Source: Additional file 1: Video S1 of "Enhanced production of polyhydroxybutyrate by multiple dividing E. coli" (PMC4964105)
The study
The authors delete the genes minC and minD, whose products regulate where the division site (the FtsZ ring) forms, in Escherichia coli JM109. They examine cell division, cell shape, growth and storage of the bioplastic polyhydroxybutyrate (PHB) in the mutant, and in other experiments overexpress division and cell-shape genes in it.

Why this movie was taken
It is part of the basic description of the E. coli JM109 ∆minCD double deletion mutant, following live cells over time. It is a single greyscale panel that appears to be transmitted light; no fluorescent marker is mentioned, so FtsZ rings and DNA are not labelled. The caption does not give the medium, temperature or frame interval. The printed clock, read as hours:minutes:seconds, runs from about 1:44 to 5:22; what its zero refers to is not stated. Scale bar 5 µm. No wild-type control is shown in the frames provided. The file is small (176 by 144 pixels) and some frames are repeats.

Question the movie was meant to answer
How do cells lacking minC and minD grow and divide over time?

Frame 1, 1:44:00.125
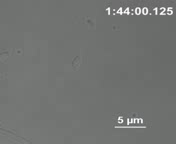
An E. coli cell divides where FtsZ polymerises into a ring under the membrane and recruits the machinery that builds the septum. Normally MinD, bound to the membrane with ATP, carries the FtsZ inhibitor MinC, while MinE drives both from pole to pole. Averaged over time, inhibition is strongest at the poles, and together with nucleoid occlusion this leaves mid-cell as the favoured site. This mutant lacks MinC and MinD, so its poles are open to FtsZ. In other min mutants, polar divisions pinch off DNA-free minicells, and the cells left behind, having missed mid-cell divisions, grow into filaments. The movie tests how growth and septum placement play out in live cells.

At this point the central cell is a short, plump rod or oval, roughly 2 to 2.5 µm long, with no visible constriction, so it is probably between divisions. Losing Min therefore does not make every cell long at every moment. A long, curved pair of edges at the lower left, running out of view for more than 5 µm, could be a filamentous sibling. The submicron dark bodies nearby are minicell-sized but could equally be debris; without a DNA label or a visible birth, they cannot be assigned. Nothing yet shows whether the central cell is growing.

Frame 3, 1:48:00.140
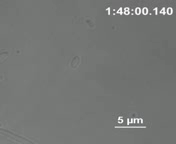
The central cell neither divides nor measurably elongates over these four minutes. Its outline comes into better focus, showing a closed oval about 2 µm long and just over 1 µm wide, with no pinch at mid-cell or near either pole. That supports the earlier reading that it is between visible constrictions, though an unlabelled FtsZ ring could already be in place, since in E. coli the ring usually assembles well before the envelope narrows.

The lack of elongation does not mean growth has stopped. If the cell were doubling in, say, 30 to 60 minutes, wall synthesis would add only about 0.1 to 0.2 µm in this interval, roughly one pixel here.

The long body at the lower left still shows smooth, parallel edges with no septum in the visible part, as a filament would. Its outer edge lies slightly farther out, but refocusing could account for that as well as growth or movement.

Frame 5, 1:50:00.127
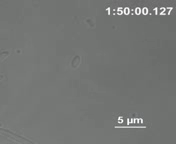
The central cell shows no measurable growth or division in these two minutes. It remains an unpinched oval about 2 µm long, so no septum is visibly closing at mid-cell or at either pole. At an ordinary E. coli growth rate, wall synthesis would add less than 0.1 µm in this time, too little to resolve here, so slow growth and a lag are still both possible.

The cell also keeps its orientation and does not swim or tumble, so it is probably held against a surface. Its slight displacement is matched by the neighbouring small bodies, which suggests drift of the field rather than motility. The possible filament still shows no septum along its visible edges, and none of the minicell-sized bodies can be traced to a division.

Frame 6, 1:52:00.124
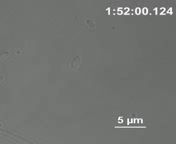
The central cell again shows no resolvable growth or division. It is still a single oval about 2 µm long, and its fainter outline, especially at the lower end, comes with a focus change across the field, so it is not evidence of lysis or of a septum forming at that pole. Eight minutes into the clip, a cell doubling every 30 minutes would have added roughly 0.4 µm, and one doubling every hour about 0.2 µm. The blurred first view makes the starting length too uncertain to rule out either, though sustained fast growth now looks somewhat less likely.

The minicell-sized bodies hold their positions relative to the cell, and no new one appears beside it, so no polar division has been caught. The possible filament likewise shows no septum along its visible edge, but a shallow constriction could be missed at this contrast.

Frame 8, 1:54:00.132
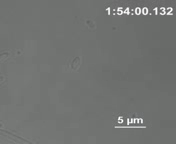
The central cell still shows no resolvable growth or septation. It remains one unpinched oval about 2 µm long, and its lower end is again outlined, so the fading two minutes ago was indeed focus and the envelope there is intact. Ten minutes without clear elongation fits slow growth or a lag better than rapid doubling, but at this resolution it cannot show that wall synthesis has stopped. It also says little about Min, because losing MinC and MinD changes where FtsZ can assemble and does not directly block elongation.

At the left edge, a second body shows a rounded end and is probably another rod-shaped cell. Its tip reaches slightly farther into view, but the small bodies and the central cell shift by a similar amount, so drift explains most or all of this. With its other end hidden, its growth cannot be measured. No minicell-sized body has visibly formed, and the possible filament shows no septum.

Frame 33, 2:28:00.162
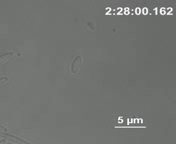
The central cell is now clearly growing by elongation, so its wall-building machinery is active without MinC and MinD. It has gone from about 2.2 to 3 µm in 34 minutes with little change in width, as expected when new peptidoglycan is inserted along the side walls. If growth is exponential, that implies a doubling time of very roughly 60 to 100 minutes. The earlier standstill was therefore probably growth too small to resolve, though a lag remains possible. No pinch is visible at mid-cell or either pole, so the cell has lengthened without visibly dividing. At 3 µm this is not yet filamentation, as a normal rod can reach that length before dividing.

At the left edge, two rounded cell ends now reach roughly 0.7 µm farther into view, while the dark body beside the upper one has not advanced with it. That is more than drift, so these cells are probably elongating or being pushed by growing neighbours. The small dark bodies show no clear growth, consistent with either minicells or debris.

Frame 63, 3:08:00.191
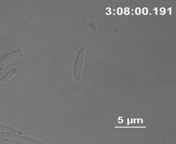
The central cell keeps elongating and has still not divided, so its growth is running ahead of septation. It lengthens from about 2.9 to 5.2 µm in 40 minutes at nearly constant width. That implies doubling in roughly 45 to 50 minutes, faster than my earlier estimate, which probably included slow growth or a lag. No mid-cell constriction is resolved. The narrow upper end could be a tapered or tilted pole, and no minicell separates from it. In min mutants, FtsZ can be spent on polar rings, delaying division at mid-cell. That would fit here, but one 5 µm cell without a wild-type comparison does not yet prove filamentation.

At the left edge, the upper cell's tip reaches the small dark body that lay ahead of it, so that body was not pinched off during this advance. The lower cell also shifts toward its neighbour, probably through growth plus pushing. The bundle at the lower left extends farther into view, carrying a dark body with it, as expected for long cells elongating side by side.

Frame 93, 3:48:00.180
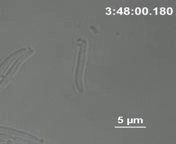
The central cell is behaving as a Min-deficient cell would, elongating without a mid-cell division while dividing repeatedly at one pole. It lengthens from about 5.2 to 8.5 µm in 40 minutes at nearly constant width, doubling in roughly an hour. No pinch is visible along its length, so filamentation is now much better supported.

Two submicron bodies arise in turn at its upper pole. A small knob projects from the tapered tip by 3:16, sits beyond a narrow neck by 3:24-3:26, and lies at the side of the pole by 3:30. A second knob then forms on the tip by 3:34-3:36 and shifts to the same side by 3:48. Both are visible together in between, so they are separate bodies. They are very probably minicells pinched off in succession, with the tapered pole at 3:08 an early stage of the first. Complete separation and absence of DNA cannot be shown here. In another E. coli strain lacking MinC, grown slowly, only about 7% of divisions made minicells and half were near mid-cell (PMC4125044), so this cell's early divisions are strongly polar.

The neighbouring cells also advance, by about 2 µm at the left and over 3 µm in the lower bundle, now lying closely side by side. The body at the lower bundle's leading end travels with it, as an attached minicell would. The one at the left lay ahead of the cells until they reached it, so its origin is unknown.

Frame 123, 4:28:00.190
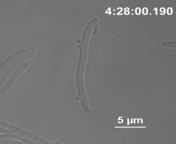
The central cell has become a true filament, with wall growth still far outpacing internal septation, while its lower pole now divides as the upper one did. It lengthens from about 8.5 to 16 µm along its curve, doubling in roughly 45 minutes, and no mid-cell constriction is resolved. Its width barely changes, so wall insertion along the sides continues.

A submicron body forms on the lower tip by 3:56-4:00 and is pushed to its side by 4:04. It then stays in place as the tip grows past it. By 4:20 another knob is set off from the new tip, still touching it at 4:28. Neither body was there when the interval began, so minicells from successive polar divisions are much likelier than debris. Both poles are therefore used, as expected if FtsZ is unprotected at each.

The two upper polar bodies have stayed nearly fixed in the field while the filament tip has pushed about 4 µm past them. Polar wall is inert in growing E. coli (PMC8042023), so growth could not carry attached minicells that far back. They have probably separated and stuck to the surface. The longer dark body by the upper tip was already there at 3:48, so the cell merely reached it. Pushing against it or surface drag may explain the bending.

Neighbours divide internally before this cell does. In the left group, new ends separate around 3:58-4:00, leaving a cell of about 6 µm, and crossbands appear in the lower bundle by 4:24-4:28.

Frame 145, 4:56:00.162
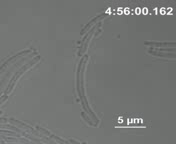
The filament has started to divide internally, so losing Min delayed septation between the poles rather than abolishing it. The lower polar body first moves to the flank by 4:30, probably released as another minicell. The filament is then nearly 20 µm long when septa become visible. One narrows about 2 µm from the lower end at 4:36-4:38, and by 4:42 that short piece has folded back beside its sister. Another cuts near the upper end at 4:38-4:40, and the cell beyond it, at least 5 µm long by 4:56, slides alongside. A third crossband lies along the remaining length at 4:48 and becomes a clear gap at 4:50. By 4:56 its new poles slip past each other, leaving unequal cells of about 6 and 11.5 µm.

Summed length is at least 25 µm, so elongation continued through division, doubling in about 40 minutes. Septa completed within 15 minutes suggest that several sites were active together. Without MinCD, chromosome-linked cues such as nucleoid occlusion probably still steer FtsZ between segregated chromosomes. In another E. coli strain lacking MinC, divisions cluster at a half, a third and a quarter of cell length, matching nucleoid layout (PMC4125044). A filament offers several such sites, giving uneven daughters. The short piece grows from about 2 to 3 µm after its birth, so it probably carries DNA, unlike a minicell.

Further breaks appear in the left and lower bundles, so internal division is widespread.

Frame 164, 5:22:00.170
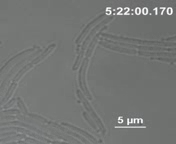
The filament's descendants now divide in quick succession while still elongating, so septation is partly catching up with growth. In the 11.5 µm cell, a septum near the lower third is visible by 5:00, and by 5:12 the new ends begin to slide past each other. A second septum becomes visible in its upper part around 5:14 to 5:18. The three products measure roughly 4, 7 and 8 µm, and their sum implies doubling in about 35 minutes. The 6 µm cell beside them reaches about 10 µm, a similar rate, without a clear septum. The daughters are still unequal and mostly long, as expected if FtsZ uses several internal sites without Min to favour one.

The folded 3 µm piece grows to nearly 4 µm, strengthening the case that it inherited a chromosome. The tiny body beside the lower flank, which formed at the filament's pole, neither grows nor moves appreciably, as expected of a DNA-free minicell that has separated.

A left-hand filament also gains a new crossband. The right-hand bundle advances nearly 8 µm and touches the central chain by 5:20. Its poles do not grow, so elongation along the many cells behind them is probably pushing it. In the lower bundle, a cell is levered outward from its neighbours, again consistent with growth pressure.

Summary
In wild-type E. coli, MinC, positioned by MinD and MinE, keeps FtsZ from assembling at the poles, and nucleoid occlusion protects the chromosomes. Without MinC and MinD, envelope growth continues here while septation is first polar and only later internal. From 1:44 to 1:54 the central cell, about 2 µm long, shows no resolvable growth. It then elongates at nearly constant width to about 3 µm by 2:28, 5.2 µm by 3:08, 8.5 µm by 3:48 and 16 µm by 4:28, with no resolved mid-cell septum. Two minicell-sized bodies form in turn at its upper pole between 3:16 and 3:48, and two at its lower pole between 3:56 and 4:30. From 4:36 internal septa cut the filament, then nearly 20 µm long, and by 4:50 it is a chain. Further divisions by 5:22 leave uneven cells, most of them still long. Apparent doubling time shortens from roughly 60-100 minutes to 35-40, though not steadily. Neighbouring filaments also lengthen, bundle and form internal septa, some before the central cell does. FtsZ competition between poles and interior sites probably explains the delay.

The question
The movie answers partly. Cells lacking MinC and MinD grow by elongation, become filaments, and later divide at several internal sites into unequal daughters. The 2:28-4:28 frames show growth without resolved mid-cell division, and 4:36-5:22 show the delayed divisions, so division is not abolished. Polar minicell formation is well supported: four submicron bodies emerge on the poles of one cell, move aside and do not visibly grow. The two upper ones and the first lower one are left behind as the tips grow past, though DNA content cannot be seen. Only one cell is followed from short rod to chain, with no wild-type control, FtsZ label or complemented strain. The movie therefore cannot measure how often each division type occurs or show that Min loss causes it. In another strain lacking MinC, about half of divisions were near mid-cell and 7% made minicells under slow growth (PMC4125044), so this lineage need not be typical.

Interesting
First, polar divisions come first and internal ones follow, three within about 15 minutes once the filament is nearly 20 µm long. Septation may need enough FtsZ, or enough cleared gaps between nucleoids, to supply several rings. In Bacillus subtilis lacking MinD, cells must lengthen to accumulate a threshold of FtsZ for medial division (PMC7078482). In E. coli filaments starved of FtsZ, restoring it reactivates all the waiting sites (PMC5061873). Confidence is low to moderate from one lineage. Time-lapse with labelled FtsZ and DNA, at varied FtsZ levels, would test this.

Second, a piece cut off at about 2 µm near the lower pole grows to nearly 4 µm by 5:22, while a submicron body pinched from that pole earlier does not grow. Unequal septation probably yields both chromosome-bearing short cells and DNA-free minicells. Confidence is moderate for both. A nucleoid label and lineage tracking would tell.

Third, new daughters slide past one another, a cell in the lower bundle is levered outward, and filaments pack into aligned bundles. Growth pressure against surface friction probably buckles chains at fresh septa. Sliding is clear, its cause uncertain. Tracking cells in straight microchannels or on surfaces of different adhesion would separate mechanics from adhesion.

